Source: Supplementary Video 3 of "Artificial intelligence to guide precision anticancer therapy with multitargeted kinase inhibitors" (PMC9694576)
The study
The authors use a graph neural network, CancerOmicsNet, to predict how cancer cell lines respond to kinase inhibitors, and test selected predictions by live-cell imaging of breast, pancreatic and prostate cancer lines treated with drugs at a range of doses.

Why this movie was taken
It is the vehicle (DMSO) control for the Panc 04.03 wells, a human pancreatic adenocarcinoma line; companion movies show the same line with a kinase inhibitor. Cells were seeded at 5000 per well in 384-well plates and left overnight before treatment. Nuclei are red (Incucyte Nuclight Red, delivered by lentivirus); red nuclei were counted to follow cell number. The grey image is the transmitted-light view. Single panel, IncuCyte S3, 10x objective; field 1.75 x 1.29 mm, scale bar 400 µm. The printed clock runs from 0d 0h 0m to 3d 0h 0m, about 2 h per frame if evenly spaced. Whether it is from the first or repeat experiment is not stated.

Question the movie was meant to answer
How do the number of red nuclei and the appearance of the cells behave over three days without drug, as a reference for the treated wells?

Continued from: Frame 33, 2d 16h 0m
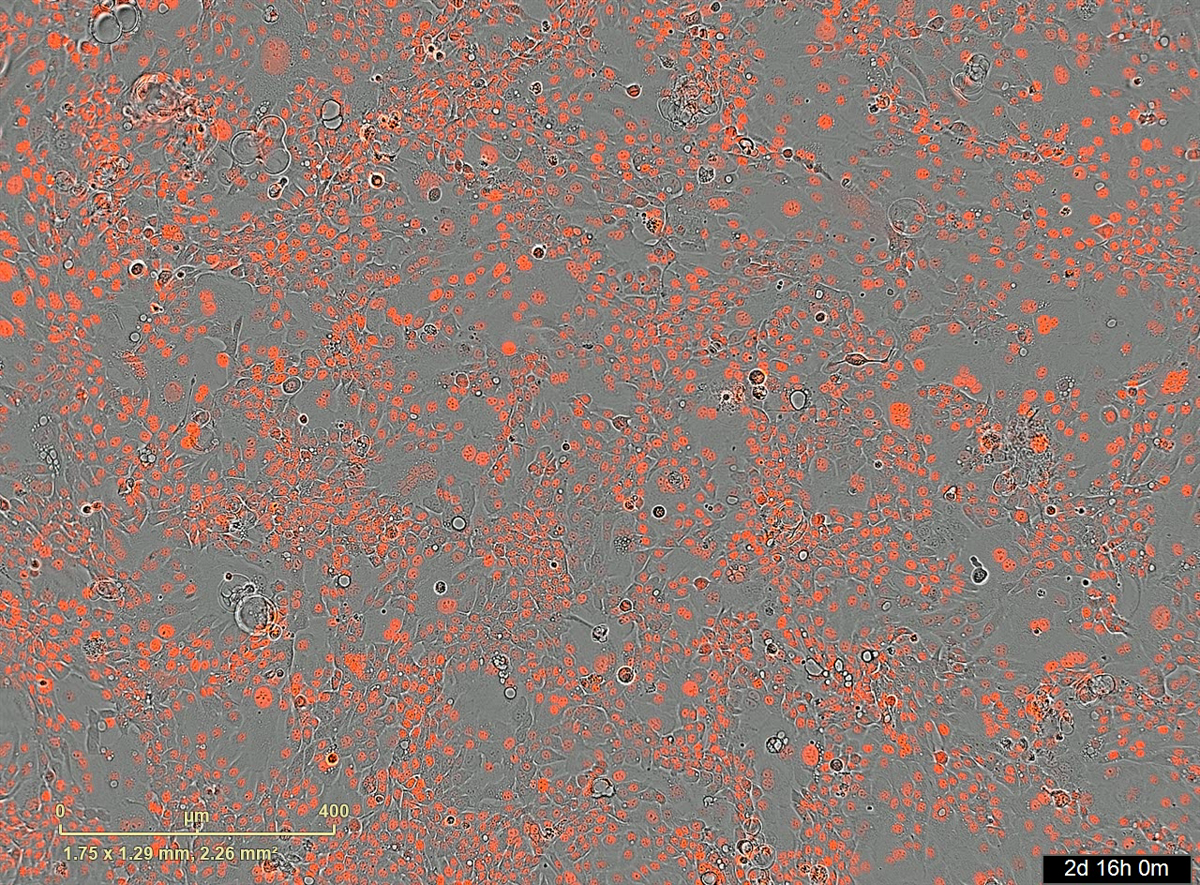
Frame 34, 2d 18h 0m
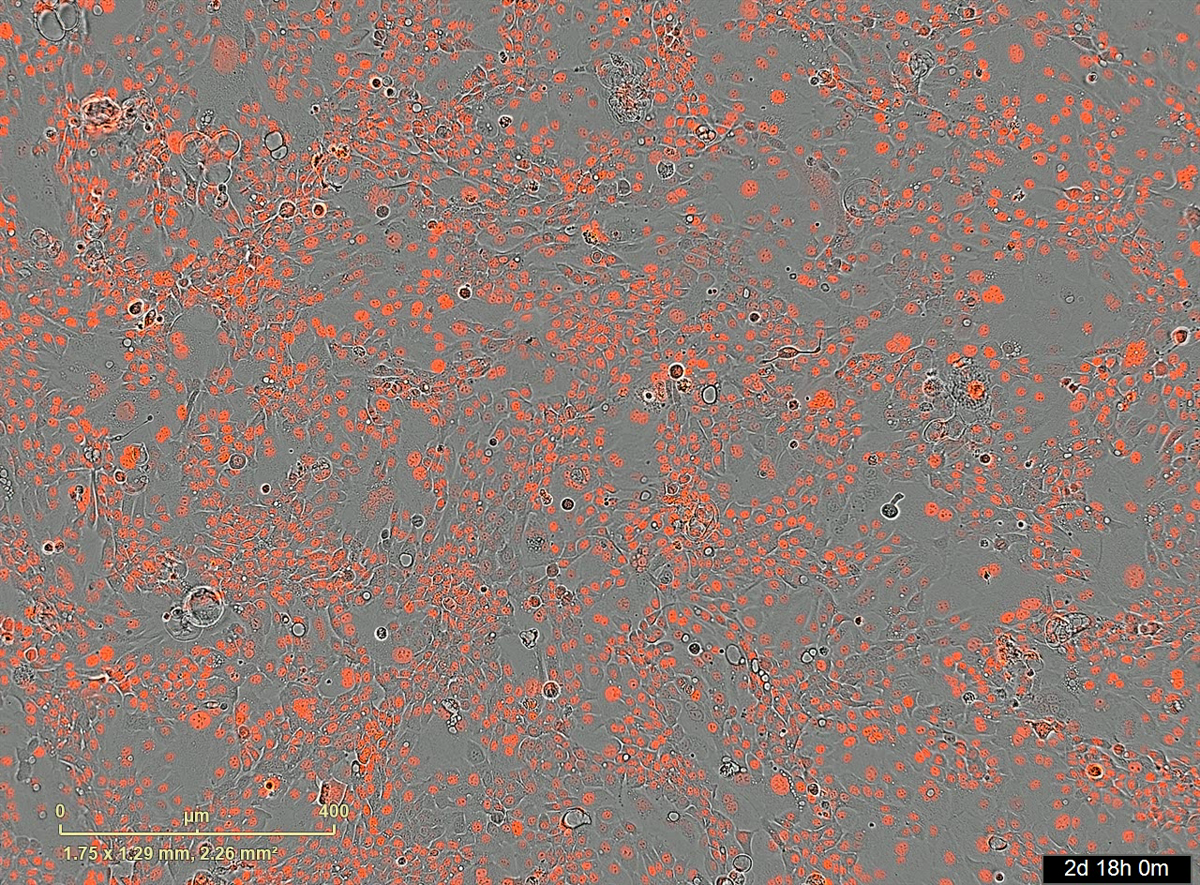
The sheet now flows left along an arc: nearly straight left through the centre, up and left at the lower right, and down and left in its left and lower parts. On the right, the granular clump and a foamy cluster below it each travel about 100–120 µm up and left. Near the centre, dark bodies and a large nucleus go about 115–135 µm almost straight left, while the broad paired-nucleus cell at left moves about 70 µm down and left. Such curved, unequal flow stretches and turns cells: at left a thin, knobbed process swings obliquely, and lower cells are drawn into a taut, narrow bundle. Junctional pulling with locally reoriented traction is probable; unseen crowding outside the field could also steer the flow.

The right-hand clump regains a compact outline around its labelled nucleus, which weakens my shedding idea. The lower-left sphere keeps its rim and is now swept about 75 µm left. Exchange across the edges still masks net proliferation.

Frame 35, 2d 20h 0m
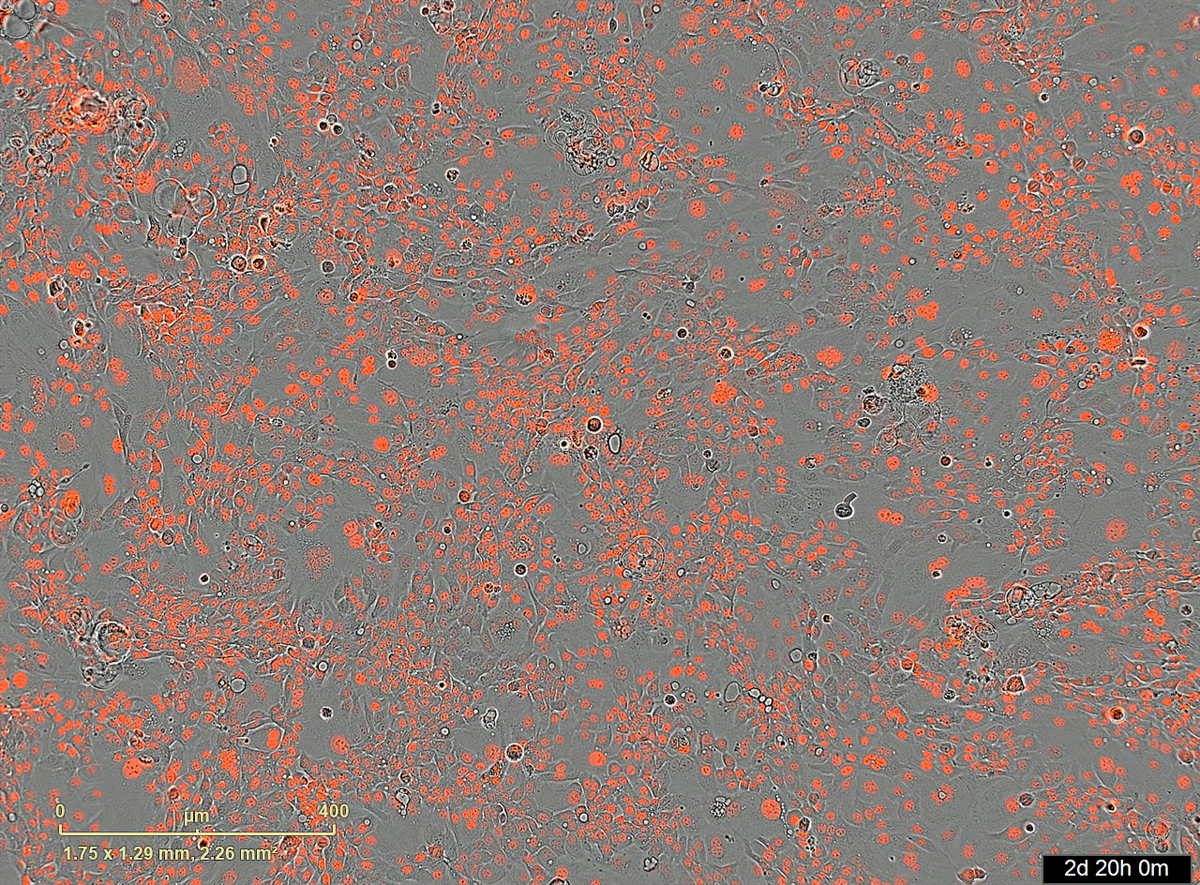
The sheet's arc is tightening into a larger rotational flow, as cells in the centre that were moving straight left now curve downward too. Central dark bodies travel about 140–150 µm down and left, and lower-central cells go about 105–140 µm, mostly down. The right-edge clump moves about 90 µm left, while cells at lower right still climb roughly 75 µm up and left. Swirls like this occur in other confluent epithelia, where neighbours align their traction; crowding or pulling outside the field could also steer this one.

The lower-left sphere now joins the stream, jumping about 140 µm down and left. Its rim becomes uneven, and elongated cells form a taut band trailing from it. Pulling by attached cells probably deforms it, though partial fluid loss or turning is possible. A giant cell with a speckled, clustered nuclear signal travels about 120 µm and keeps that pattern, favouring a stable multinucleate or multilobed cell over one in mitosis.

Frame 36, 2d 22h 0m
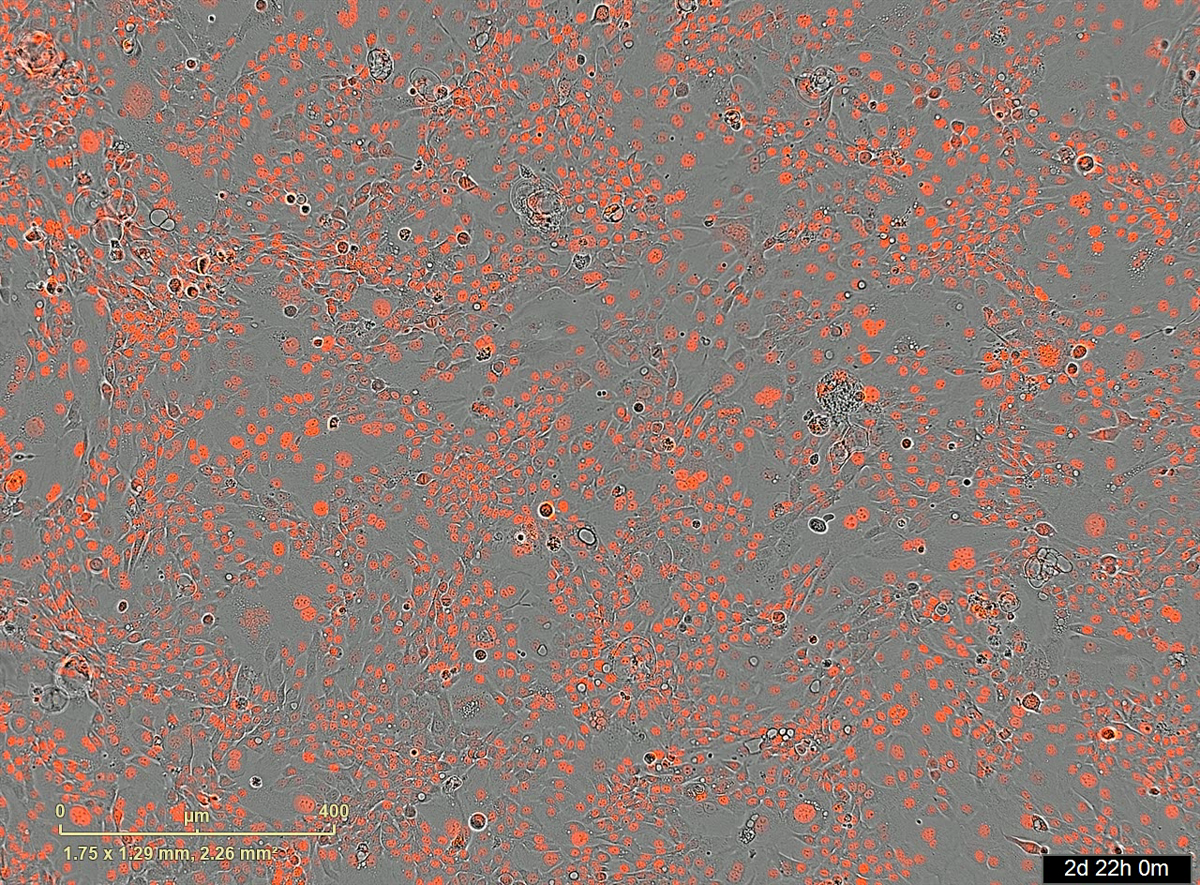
The sheet's rotation now looks nearly closed, as cells around a slowly moving core right of centre circulate left above it, down beside it and right beneath it, with a weaker climb on its far side. Dark bodies and a ring-like cell left of the core travel about 145 µm downward, while a vacuole chain at the lower centre goes about 70–85 µm down and right. The blistered cluster at lower right climbs about 50 µm. Neighbour alignment could sustain this swirl, but modelling of other epithelial sheets shows that persistent, uncoordinated crawling coupled through an elastic sheet is enough to give swirl-like motion (PMC7075903); pushing or pulling beyond the field could also contribute.

The lower stream also splits: the giant cell with clustered nuclear signal moves about 125 µm down and left, keeping its pattern. The sphere near it slows to about 70 µm and retains a rim beside a clear, thin-walled lobe, so earlier deformation did not destroy it. The right-hand granular clump rounds up as it drifts left, fitting cohesion or cortical contraction; dying cells could also contribute. Circulation across the edges still prevents this count from isolating division.

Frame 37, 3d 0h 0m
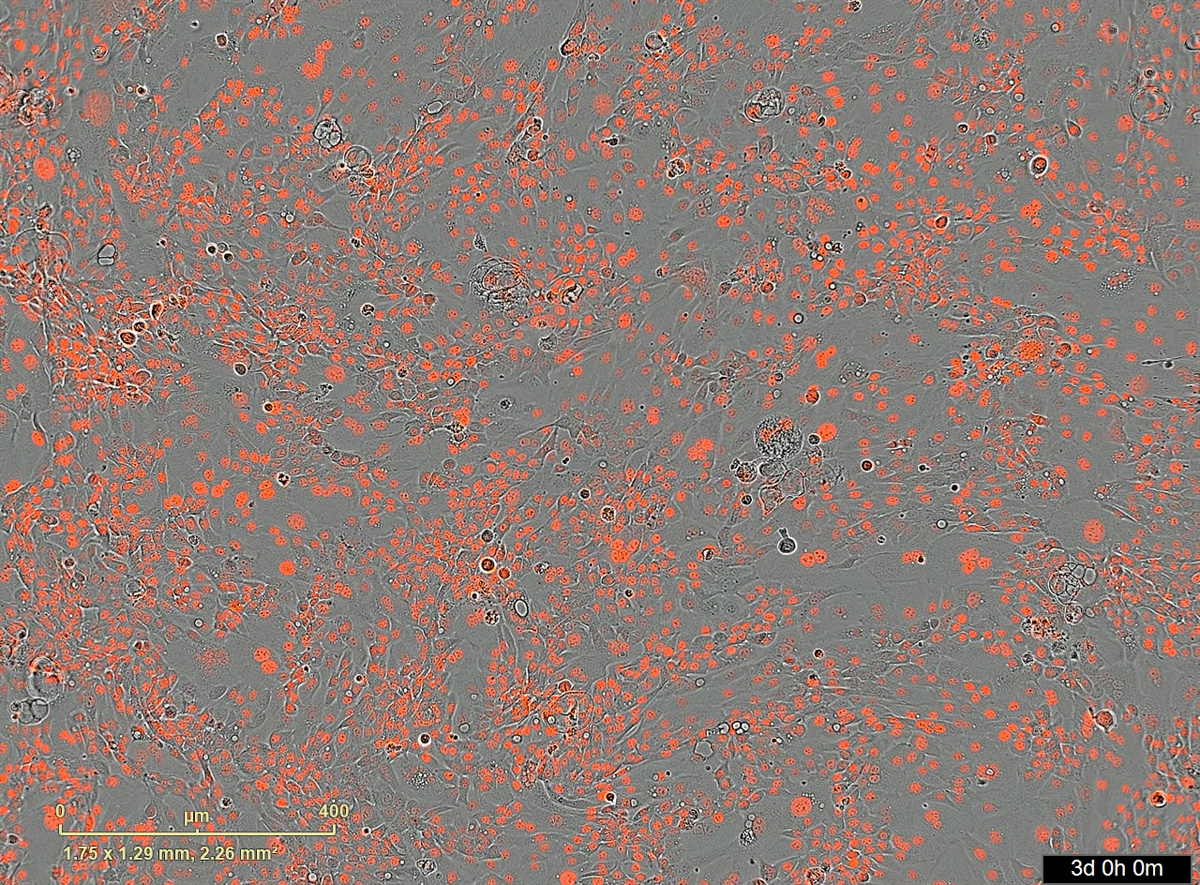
The nearly closed rotation has opened into a diverging flow, so my swirl was transient at best. Dark bodies at upper left, the upper multilayered clump and the lobed blister each travel about 125–140 µm down and left, and the granular clump goes about 115 µm the same way. Cells around the right edge barely move, and the blistered cluster there no longer climbs but shifts about 35 µm right and down. A cell cluster below it moves about 80 µm right, while the lower-centre vacuole chain apparently moves left. Cells between them lie in elongated streaks, fitting stretch through retained junctions.

At left, three thin-walled blisters give way to what looks like one broader, fainter ring, perhaps by fusion or flattening, though focus could contribute.

At three days without drug, the cells form a fluid, heterogeneous epithelium. Labelled nuclei number within about 10% of the 40 h level, with some vacuolated and probably dead cells but no mass loss. Division probably contributes to the expansion, but this open field cannot measure how much.

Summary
Panc 04.03 cells combine adhesion to the plastic, cell–cell junctions and motility to build an epithelium. At 0 h the field holds small islands and many single, compact cells. By 10 h islands remodel and merge while a cohesive sheet enters from above. A second sheet joins it along the top by 18–20 h, the notch between them closes by about 32 h, and the last bay closes by 42 h. Protrusion, junctional adhesion and contractile tension probably drive this closure, although none was measured directly. Division probably adds cells, but immigration clearly dominates the early gain.

Closing the free edge does not stop the cells. From 42 h they stream upward, with the fastest region shifting between places and reaching about 70 µm/h. A small hole opens at 58 h and is largely closed by 60 h. The flow turns sideways at 60–62 h, curves left and down, looks almost like a closed swirl by 70 h, then diverges by 72 h. Vacuolated bodies, cysts, multilayered clumps and rounded, possibly dead cells persist in the sheet throughout.

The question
The movie answers this partly. Labelled nuclei rise about sevenfold, from roughly 250–380 at 0 h to 1,800–2,600 at 40 h depending on the counting threshold, then stay within about 10% of that level to 72 h, once the plastic is covered. The early rise is mostly immigration: by 14 h nuclei increase about fivefold in the upper third, where the sheets enter, but only about 1.4-fold in the rest of the field, which the sheets have barely reached. The second figure is closer to local growth, though cells also cross those boundaries. Cells change from islands and compact singles to a flat, heterogeneous, mobile epithelium, without mass loss in vehicle. In the companion wells with JNJ-7706621 or PP1 the same count falls by about 40%, though clumped nuclei are undercounted. This well is a useful reference for appearance but a weak measure of proliferation, and I identified no division with confidence. Whole-well counts and replicate wells would be needed.

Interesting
First, the confluent sheet stays fluid, with neighbouring regions moving at different speeds and directions. This could mean weak jamming, locally aligned traction, or simply persistent crawling coupled through an elastic sheet, which modelling shows can produce swirls (PMC7075903). I am confident of the flow, not its cause. Velocity mapping with traction microscopy, with and without contractility or junction perturbation, would test it.

Second, some cells have giant, paired or clustered nuclear signals that do not divide here. One giant nucleus, about 40 µm across, can be followed from 18 h to 72 h apart from brief masking by a clump, and one clustered pattern persists from 62 h to 72 h while its cell moves. This could reflect failed cytokinesis, fusion or multilobed nuclei; tumour-derived lines are known to contain polyploid giant cells, often multinucleate (PMC5923373). I am confident that these nuclei exist and persist, but not of their origin. A nuclear count treats them as ordinary cells. Membrane labelling, DNA-content measurement and lineage tracking would separate the explanations.

Third, clear, thin-walled structures persist and turn as they travel, notably the lobed blister, which can be followed from about 40 h to 70 h and keeps three lobes from 48 h. They could be fluid-filled cysts, swollen vacuoles or dying-cell blebs. I moderately favour fluid-filled spaces for the persistent ones. Confocal imaging with apical-polarity, membrane and viability markers, plus inhibition of ion transport, would distinguish them.

